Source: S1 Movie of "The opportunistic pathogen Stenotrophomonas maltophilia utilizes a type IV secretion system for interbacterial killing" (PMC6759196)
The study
The authors study a type IV secretion system, a protein machine in the cell envelope encoded by the virB1-virB11 and virD4 genes, in S. maltophilia strain K279a. They mix this species with other bacteria and ask what part, if any, the system plays in how they interact.

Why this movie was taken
It follows single cells in a mixture of wild-type S. maltophilia (system intact) and E. coli; a companion movie uses a mutant lacking virD4. E. coli expresses red fluorescent protein and appears red; S. maltophilia carries no fluorescent label and appears as dark rods in phase contrast. Cells are pressed between an agar slab and a cover glass and kept at 37 °C. Single panel, phase contrast overlaid with red fluorescence. One image every 10 min; the printed clock (hours:minutes) runs from 00:00 to 03:30. Scale bar 5 µm. Any arrows were added by the authors.

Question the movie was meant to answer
What happens to individual cells of each species as they grow together, and does it depend on whether they touch?

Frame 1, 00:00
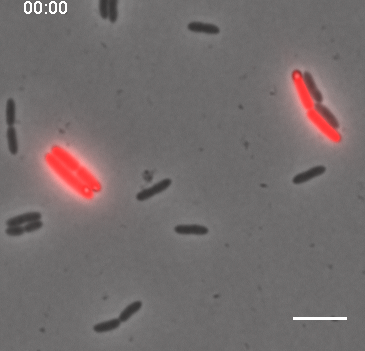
Two Gram-negative species share a surface here, and the question is whether one can act on the other through direct contact. Wild-type S. maltophilia carries a VirB/VirD4 type IV secretion system, a channel spanning both membranes. In well-studied relatives, ATPases power it and VirD4 sits at its base as the coupling protein that recruits substrates. Such machines can move DNA or proteins into another cell, and in the related Xanthomonas citri they deliver toxins to neighbouring bacteria. Delivery generally needs close contact, so touching and separated cells should fare differently if that happens here, while a freely diffusing toxin or nutrient competition should be less tied to contact.

At the start both species look intact. The E. coli cells retain their cytoplasmic red protein, so their envelopes have not grossly leaked, and loss of that signal could later report lysis. Constrictions and end-to-end pairs in both species suggest that they are growing and dividing. The field already holds an internal comparison: one E. coli pair lies flank to flank with two S. maltophilia cells, while another E. coli cluster, one long cell beside two shorter ones, touches only its own kind. Other S. maltophilia cells grow apart, free of E. coli. How long the mixed pair had been in contact before filming is unknown.

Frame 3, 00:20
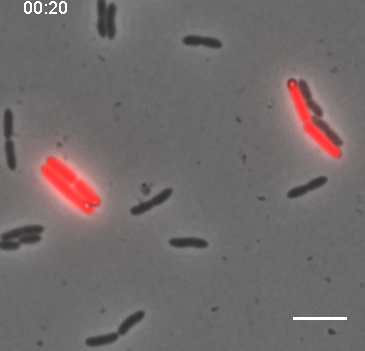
Both species are growing, and twenty minutes of contact has killed neither. S. maltophilia is elongating and building septa: isolated rods have lengthened by roughly a quarter and several now pinch at midcell, where in Gram-negative bacteria an FtsZ-guided machine draws in the envelope. The S. maltophilia cell against the upper E. coli has constricted into two nearly separate daughters, still along its flank, and its lower sister has also lengthened, so touching E. coli does not stop this species from growing or dividing.

The E. coli cells keep their red protein and rod shape, with or without contact, so there is no sign of lysis. They lengthened less: the touching pair and the contact-free cluster each grew by only about 8% end to end, so slow growth here does not depend on contact. The upper touching cell's outer pole has a sharper dark rim, but an E. coli without S. maltophilia contact has a similar pole spot, so this is not evidence of attack. Any transferred toxin would probably need more time to show.

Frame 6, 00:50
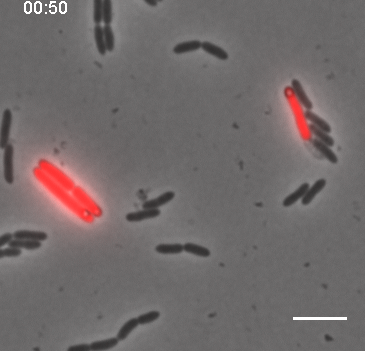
The lower E. coli of the mixed pair has lysed. It was still an intact, fully red rod at 00:30, but by 00:40 it had lost both its red protein and its phase-dense cytoplasm, leaving a pale ghost of envelope that persists at 00:50. Losing everything within ten minutes, with no swelling in the frame before, suggests the envelope failed suddenly under turgor rather than leaking slowly, although a brief swollen stage could fall between frames. A transferred toxin that cuts peptidoglycan or damages membranes could do this, as X. citri effectors do (PMC6536674), but the frames cannot identify the cause.

The neighbouring S. maltophilia are unharmed: both original cells have divided, giving four lengthening rods. The E. coli cluster without S. maltophilia contact remains intact and has lengthened, which fits contact-dependent killing, although one death could be chance. The upper touching E. coli also survives and has lengthened. Contact therefore does not kill every target on the same schedule. The virD4 mutant is needed to test the secretion system's role.

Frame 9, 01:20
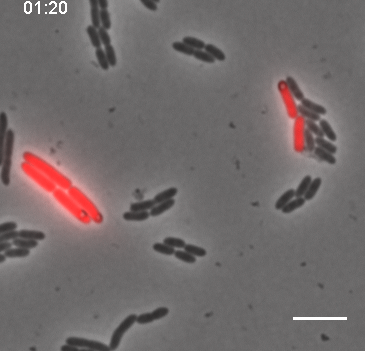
No further E. coli dies in this half hour, and contact has not stopped the survivor from reproducing. By 01:00 the touching E. coli had divided, and both red daughters have kept growing beside S. maltophilia, adding together roughly a quarter to the parent's length. The contact-free cluster grew comparably, and its long cell has divided, making four. Contact therefore is not measurably slowing growth here; if it kills, it probably does so through discrete, infrequent hits, perhaps when enough toxin reaches a target or its repair fails, though these frames show no delivery.

The S. maltophilia group beside them has gone from four cells to eight, the same doubling that isolated pairs achieved, so E. coli neighbours and lysis products bring no visible benefit or cost. Its growth is closing over the fading ghost and placing more cells along the lower E. coli daughter, increasing that cell's exposure. Polar spots also sharpen in the contact-free cluster, so they still do not indicate attack.

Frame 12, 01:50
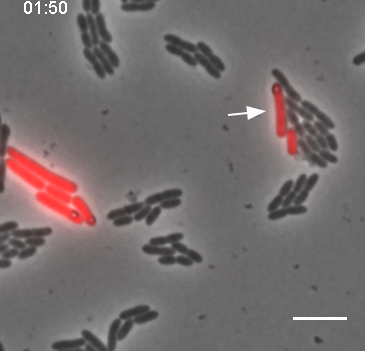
A second E. coli in contact with S. maltophilia has died, and its loss again looks like abrupt lysis. The lower red cell kept lengthening and split into two daughters by 01:40. By 01:50 its inner daughter, the one the authors' arrow marked, had vanished, while its sister remained. S. maltophilia cells now press into the vacated strip and may hide any ghost. Growth and division up to the last ten minutes argue against slow starvation. A toxin that breaches the wall or membrane fits better, and fresh septation might add vulnerability, but that is a guess.

The upper touching cell, now marked, is still intact and about a third longer. Red signal in both survivors looks weaker than before, perhaps from leakage or dilution.

The other E. coli cluster has lost no cells and now numbers five. Two deaths with contact and none without strengthen the contact link. However, that cluster's poles now reach S. maltophilia, so it is no longer a clean contact-free control.

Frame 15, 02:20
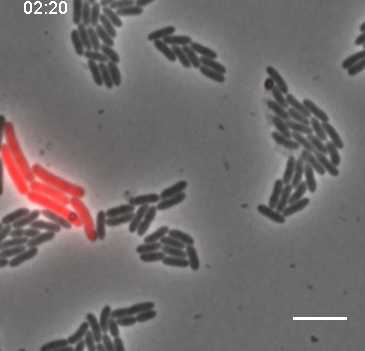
S. maltophilia's growing group has now outlived every E. coli in the original mixed pair. The upper E. coli lysed by 02:00 and the last, shorter one by 02:10, each going from an intact red rod to pale debris within one frame. That makes four deaths, and dying singly fits discrete hits better than a shared environmental failure, though the toxin and its delivery remain unseen.

The dark polar body of the upper cell outlasted lysis, so it is probably a dense inclusion of aggregated protein and not a wound. S. maltophilia keeps dividing and pushes into the vacated space.

The other E. coli lineage, now six after a division, has lengthened without a loss, but S. maltophilia now touches it on several sides, making it a fresh test. Three of its cells have dimmed by roughly a fifth beside still bright sisters: the outermost cell, whose pole reaches S. maltophilia, the long curved cell, and one with little or no visible S. maltophilia contact. Dimming may precede leakage, but is not yet a reliable sign of attack.

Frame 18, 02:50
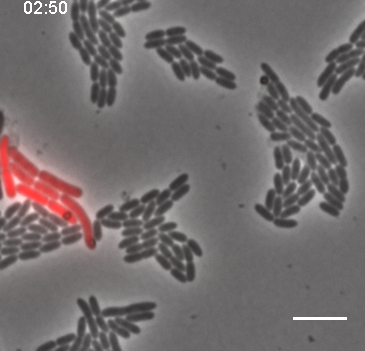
Lysis has now reached the second E. coli lineage, which S. maltophilia touched only later. By 02:30 its outermost cell, whose far pole had lain against or very near S. maltophilia since about 01:40, had lost its red protein and dense cytoplasm. The 5 µm rod left a grey remnant much shorter and somewhat broader than a rod, so its wall had probably stopped holding its shape, and this has since faded. This fifth death supports contact-dependent killing, though that contact was at most small and the delivery is unseen.

The other five E. coli have stayed intact. Four have divided, giving nine cells in all, including one that completed division with S. maltophilia along its flank. Contact may therefore raise the chance of death without arresting growth, as would occur if only occasional encounters deliver a lethal dose.

Dimming still looks like a poor warning of attack. The cell that died was one of the three dim ones, but the other two lengthened, and one divided. Diluted or uneven reporter expression is probably a better explanation than leakage.

S. maltophilia keeps multiplying with or without prey; one isolated group went from eight cells to sixteen, partly by completing septa already under way.

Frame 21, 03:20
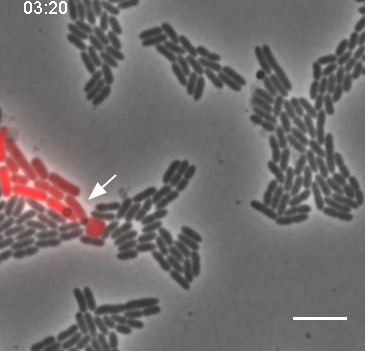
An E. coli under S. maltophilia contact is losing its shape before its contents, the first intermediate we have caught with the cytoplasm still inside. The long curved cell was an intact rod until 03:10, flanked by S. maltophilia; by 03:20 its outer half has ballooned into a squat body roughly twice a rod's width, still full of red protein, while its inner half remains a rod. It may have just divided, with only one daughter collapsing.

Peptidoglycan holds an E. coli in its rod shape, so rounding while retaining cytoplasm suggests the wall failed first and the inner membrane still holds. That favours wall damage over a membrane pore, though it does not identify a toxin. In the related X. citri, an unrestrained lysozyme-like effector likewise turns rods into spheres (PMC10933484). Earlier cells may have passed through such a stage between frames.

This cell is not yet a sixth lysis. The other E. coli remain intact and several have divided. S. maltophilia press against each other everywhere without lysing. Immunity proteins may protect them, but X. citri lacking several of its own still resisted attack by sister cells (PMC10933484), so that is not the only possibility.

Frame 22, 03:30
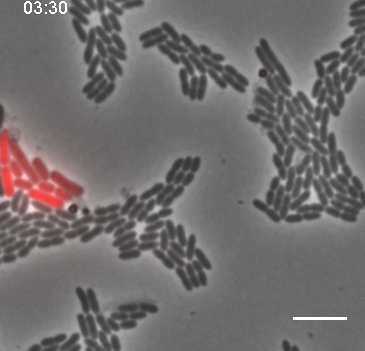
The swollen E. coli has completed its collapse: within ten minutes its red protein and dense cytoplasm are gone, so the ballooned stage was a brief prelude to lysis, consistent with wall failure followed by membrane rupture. Its rod-shaped inner half is lost too, as is the neighbouring rod that carried a dark body along the S. maltophilia front. That brings the total to seven or eight deaths, depending on whether the swollen cell had already divided. Two dark bodies outlast the lysis, again suggesting dense inclusions.

The losses cluster where S. maltophilia pressed in, while E. coli that bordered the dying cells stay intact, which argues against a broadly spreading toxin. S. maltophilia flanking the gap show no lysis and have joined across it; a surviving E. coli has also shifted into the space.

S. maltophilia is not free of death, however. At the edge of a separate group, about 7 µm or more from any E. coli, two long, end-to-end rods vanish in the same ten minutes, leaving faint wisps, so they too probably lysed. They had stayed unusually long while neighbours divided, so a division or envelope fault, or prophage-like lysis, seems likelier than E. coli attack.

Contact and E. coli death are thus strongly linked, though some touching E. coli survive. Whether the secretion system is responsible rests on the virD4 mutant.

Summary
*S. maltophilia* grows into *E. coli*, and *E. coli* dies one cell at a time along that contact. The type IV secretion system spans the envelope and could deliver a toxin into a touching neighbour, but neither machine nor toxin is visible here.

At 00:00 one *E. coli* pair lies against *S. maltophilia* while another cluster touches only its own kind. The first death, in the mixed pair, comes by 00:40. The survivor keeps growing and divides, but its descendants lyse by 01:50, 02:00 and 02:10, so no *E. coli* remains there. The second cluster grows without loss while apart. After *S. maltophilia* reaches it, from about 01:40, one cell lyses by 02:30, and two or three more by 03:30, one of them having ballooned at 03:20.

That makes seven or eight deaths, each an abrupt loss of red protein and dense cytoplasm, suggesting envelope failure. *S. maltophilia* multiplies throughout, shows no lysis beside *E. coli* and occupies the vacated space. Its only apparent lysis, two long rods by 03:30, is in a group that touches no *E. coli*.

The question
Largely answered. Individual *E. coli* lyse while *S. maltophilia* grows and divides, and death follows contact. In the mixed pair, 00:00, 00:50, 01:50 and 02:50 show progressive loss to extinction. The separate cluster loses nobody before *S. maltophilia* arrives, then loses cells (02:30, 03:30). In the companion movie, *E. coli* touching the *virD4* mutant from the start grow from three cells to about eighteen by 04:00, with no lysis seen through 04:10. Contact without VirD4 therefore did not kill, which points to the secretion system.

Limits remain. Each movie follows only one or two *E. coli* lineages, and the clean contact-free control ends at about 01:40. Contact at the 02:30 death was slight, and several touching *E. coli* still survive at 03:30, so contact raises risk without guaranteeing death. A toxin acting only at very short range is not excluded, and no movie shows delivery.

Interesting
1. The ballooned *E. coli* at 03:20 kept its red protein, then lysed by 03:30. This suggests the wall failed before the membrane, as with a peptidoglycan-cutting toxin. Moderately sure, from one cell; the short, broad remnant at 02:30 fits. Not every toxin need do this: in another movie of the study, *E. coli* induced to make the *S. maltophilia* protein Smlt3024 with a pelB export signal grows slowly without lysing. Test with imaging every few seconds, wall and membrane dyes, and osmotic protection.

2. Two long *S. maltophilia* rods vanish by 03:30, leaving wisps, about 7 µm or more from any *E. coli*. They had lengthened for an hour without separating. Fairly sure of lysis, unsure of cause: a division fault or its own endolysin, which lyses another *S. maltophilia* strain after DNA damage (PMC13393414). Test with a DNA-damage reporter and an endolysin mutant.

3. Dark bodies in *E. coli*, polar in several cells, outlast lysis (02:50, 03:30). They are probably aggregated protein, which in *E. coli* collects at old poles (PMC3636022). The clearest carriers here died, but two carriers touching the *virD4* mutant stayed intact, so the bodies do not kill by themselves. Whether they add vulnerability is open. Test with an IbpA aggregate reporter and death rates matched for contact.

4. *S. maltophilia* cells shorten from about 3 µm at 00:00 to roughly 2 µm by 02:50, even in groups away from *E. coli*. Division may be outpacing elongation as nutrients or oxygen fall, or as cells adapt to agar. Fairly sure of the shortening, unsure of the cause. Test under perfused fresh medium.

